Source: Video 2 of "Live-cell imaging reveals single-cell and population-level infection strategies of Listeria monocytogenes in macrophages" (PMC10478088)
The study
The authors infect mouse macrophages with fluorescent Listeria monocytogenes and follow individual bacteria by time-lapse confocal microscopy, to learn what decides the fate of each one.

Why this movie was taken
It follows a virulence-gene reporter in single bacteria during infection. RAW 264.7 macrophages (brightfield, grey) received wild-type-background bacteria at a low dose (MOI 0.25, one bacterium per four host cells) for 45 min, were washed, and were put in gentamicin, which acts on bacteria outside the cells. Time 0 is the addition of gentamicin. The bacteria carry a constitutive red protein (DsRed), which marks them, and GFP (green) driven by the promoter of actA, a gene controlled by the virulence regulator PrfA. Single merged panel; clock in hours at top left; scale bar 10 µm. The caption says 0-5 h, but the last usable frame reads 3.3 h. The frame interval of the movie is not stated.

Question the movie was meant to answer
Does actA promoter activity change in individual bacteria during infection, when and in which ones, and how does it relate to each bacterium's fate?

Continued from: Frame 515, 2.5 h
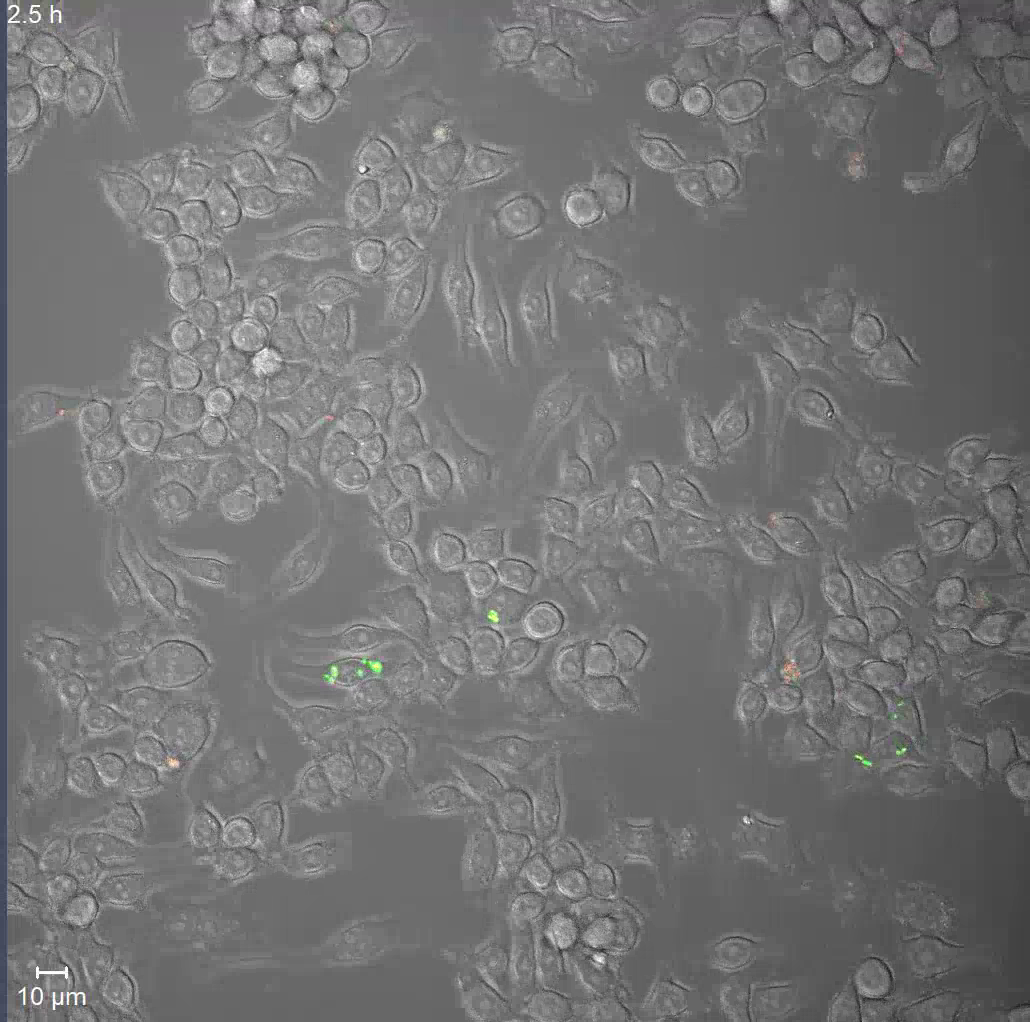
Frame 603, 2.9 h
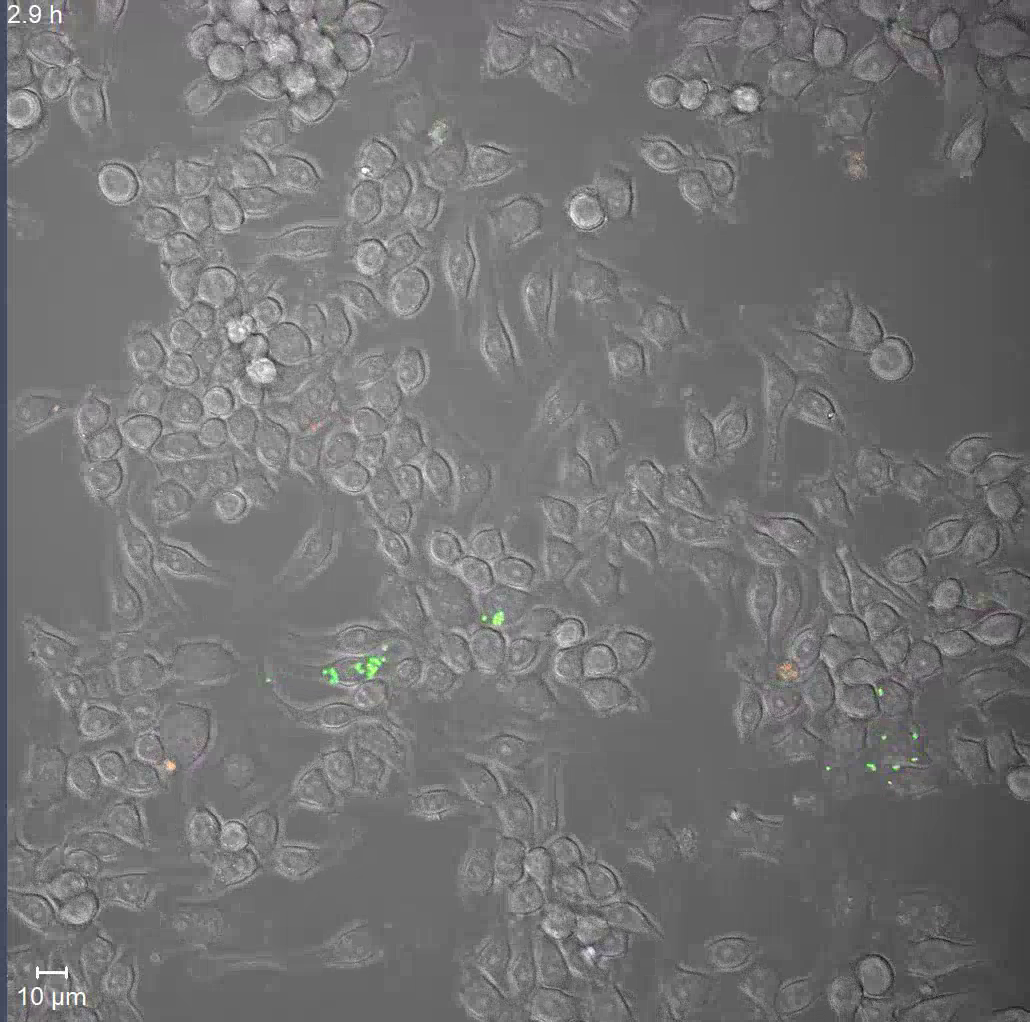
The actA-on bacteria are shifting from clustered growth to dispersal. In the lower right-hand cluster, the rods and spots become about eight small GFP-bearing bodies scattered over roughly 30 µm, apparently across more than one macrophage. Division followed by ActA-driven actin motility, perhaps with spread between cells, would explain this better than growth in place. No tails are visible, and focus changes the count.

Beside the central cluster, bacteria fill more of the elongated host around its nucleus. From about 2.7 h one or two small GFP-bearing spots also appear and disappear, in changing places, in the thin, spread region about 15-20 µm beyond the main group, probably motile bacteria in a flat host extension. The first site remains clumped but gains a small satellite a few micrometres away, so dispersal differs between sites.

The large-cluster bacterium shifts about 5 µm yet stays GFP-silent and shows no sustained growth.

Bacteria-bearing macrophages show no clear lysis. The rounded neighbour beside the first site divides, confirming mitosis. In the large cluster, another rounded cell, with no visible bacterium, cleaves into two at about 2.75 h; one daughter is granular and irregular, probably blebbing as it leaves mitosis.

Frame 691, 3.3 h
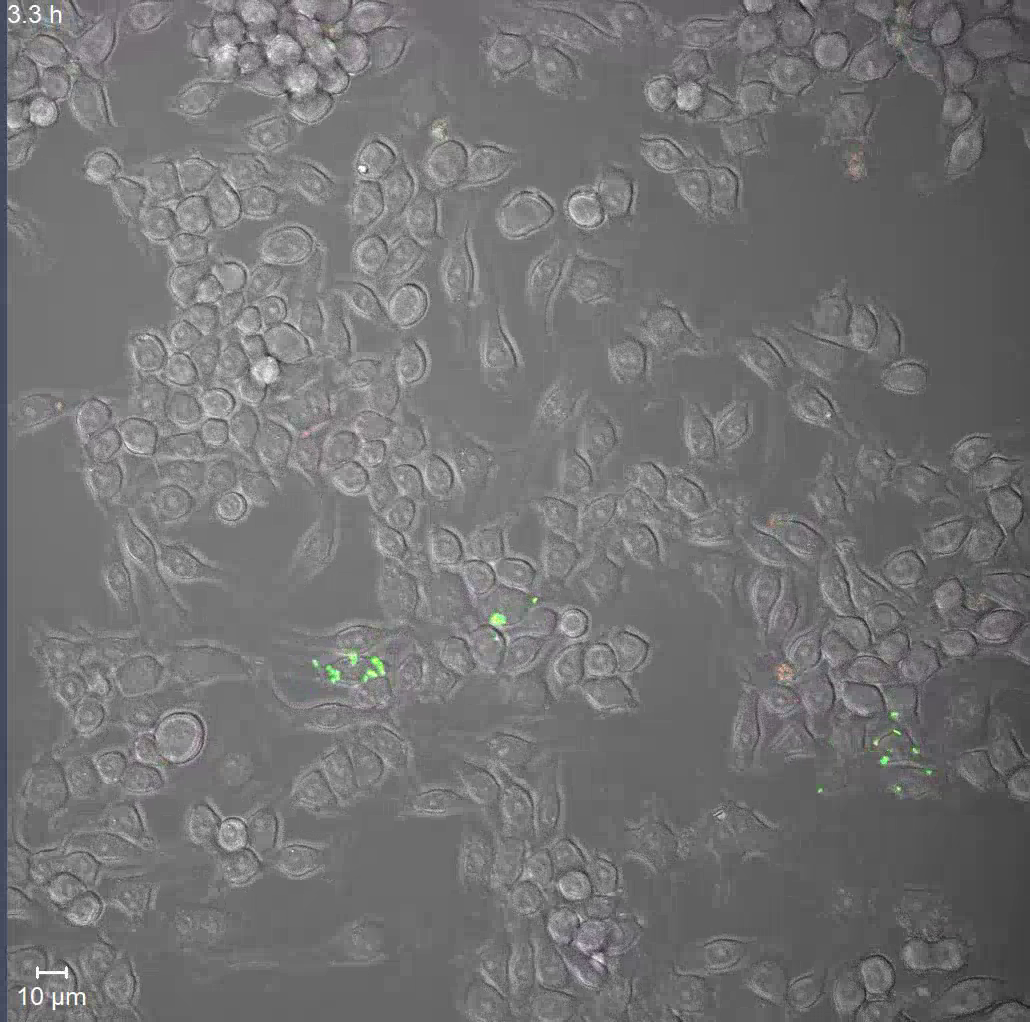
Dispersal of the actA-on bacteria has reached every site, and here one bacterium can be followed as it travels. In the lower right-hand cluster, a GFP-bearing bacterium crosses about 23 µm between 3.2 and 3.3 h, roughly 5 µm per minute, while neighbours stay put. That matches known ActA-driven speeds and cannot be host crawling, though no tail is resolved. About nine short rods and spots there now span some 37 µm.

At the first site, a GFP-bearing bacterium appears abruptly about 9 µm from the clump at about 2.95 h and stays near the host's border, drifting to 13 µm; others come and go beside it. Beside the central cluster, clumps are distributed more widely around the nucleus, and single bacteria repeatedly leave it and reach the border of the adjacent elongated macrophage. Their hosts still show no clear lysis.

The large-cluster bacterium shifts a few micrometres, still DsRed-bearing without clear GFP. So growth and dispersal follow actA induction here, but do not prove it causes them.

Apparently uninfected macrophages keep dividing. The granular daughter in the large cluster loses its blebs and becomes smooth by about 3.2 h, so it recovered from division rather than dying.

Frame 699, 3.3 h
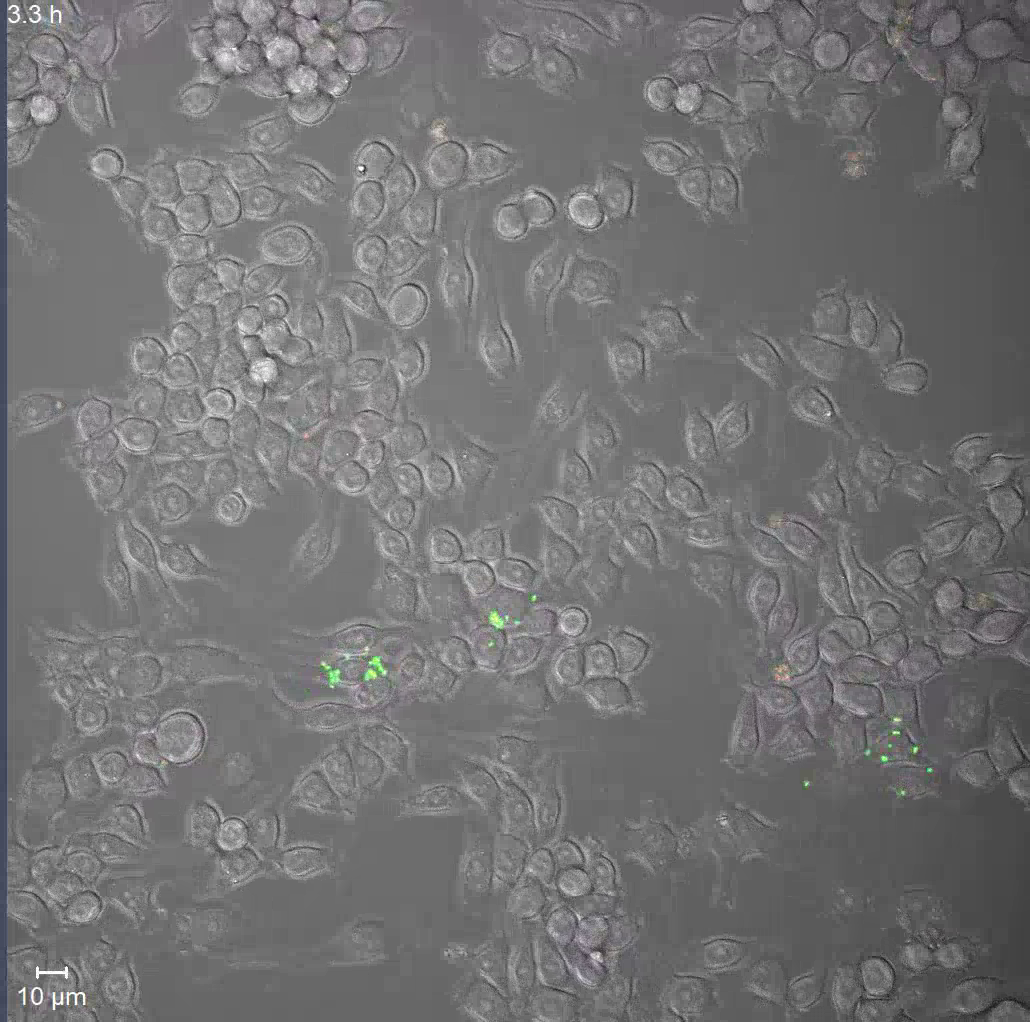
The actA-on bacteria keep moving apart while their hosts stay intact. Only about two minutes have passed, and the clock still reads 3.3 h. In the lower right-hand cluster, the outermost GFP-bearing bacterium shifts back and forth and ends roughly 5 µm further from the group, while others rearrange around it. That is compatible with ActA-driven motility that changes direction, but no tail is visible. At the first site, the clump loosens and small GFP-bearing spots separate from it, probably daughter bacteria dispersing, though focus may contribute. Another GFP-bearing bacterium, just inside the edge of the round macrophage next to the clump, moves toward that cell's middle. This may be spread into a new host, though it could lie above or below it. Beside the central cluster, most bacteria still flank the nucleus.

The large-cluster bacterium does not visibly change: it remains a small DsRed-bearing spot without clear GFP, beside the border of its host.

Apparently uninfected macrophages complete or continue division: one rounded cell near the top splits into two, a dumbbell-shaped cell at lower right deepens its furrow, and a large-cluster cell pinches.

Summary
Macrophages take up Listeria into vacuoles. From other work, bacteria that breach the vacuole reach the cytosol, where PrfA becomes fully active, actA switches on and ActA recruits host actin (PMC4945081). At 0 h, sparse bacteria carried DsRed, nearly all without evident GFP. The actA reporter then came on at three of these places: by about 0.3 h in the central cluster, where a weak mixed signal was already present at 0 h; at 0.45-0.7 h in the neighbouring elongated macrophage; and from about 0.9 h in the lower right-hand cluster. Bacteria at these sites kept their GFP and multiplied: a chain about 6 µm long at 0.8 h became large clumps on both sides of the host nucleus by 2.9-3.3 h. Near 1.5 h, two progeny in the right-hand cluster moved at about 6 µm per minute across an apparent border between macrophages. Their descendants scattered over about 37 µm by 3.3 h, one travelling 23 µm at 5 µm per minute. Bacteria left the clumps at the other two sites from about 2.7-3.0 h. Actin-based motility is the best explanation, though no tail was resolved. DsRed bacteria elsewhere stayed GFP-silent; most faded, and one in the large cluster persisted throughout. Macrophages at the actA-on sites showed no clear lysis, while apparently uninfected macrophages kept dividing.

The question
Partly. actA promoter activity rises in some bacteria, asynchronously, between about 0.3 and 0.9 h, then its GFP persists. The clearest switch is beside the central cluster, where a DsRed-only rod at 0 h gives way in the same cell to one with both proteins at 0.45 h and then to GFP-dominated bacteria; the 0.0, 0.8 and 1.2 h frames show the staggered induction. The pair that appears near 1.5 h is progeny of the third site, not a fourth induction. The 1.6, 2.9 and 3.3 h frames link actA-on sites to multiplication, movement and apparent spread, while no bacterium that stayed DsRed-only multiplied. This is an association in very few bacteria, and identity was lost briefly while two of them switched. Vacuoles and killing are not visible, stable GFP hides any shutdown, bacteria leave focus, and usable frames end at 3.3 h.

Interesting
First, progeny stay mostly clumped around the nucleus in the elongated macrophage, with only a few leaving from about 2.7 h, but spread early and widely in the right-hand cluster, despite later induction there. Hosts may differ in actin supply or crowding, or bacteria in ActA display. The difference is clear, its cause is not. Imaging F-actin in live hosts, with an actA mutant as control, would test this.

Second, bacteria lose visible DsRed as GFP comes to dominate, while the silent bacterium keeps it. Growth may dilute slowly maturing DsRed, or bright GFP may simply mask it in the merge. I am moderately sure of the shift, unsure of the cause. Separate-channel quantification and a faster-maturing constitutive reporter would help.

Third, I saw no division of hosts at actA-on sites, although apparently uninfected neighbours divided often. Infection may delay the cell cycle, but with so few hosts chance is a strong alternative, so confidence is low. A cell-cycle reporter in many infected and bystander macrophages, with an LLO-deficient strain, would test it.

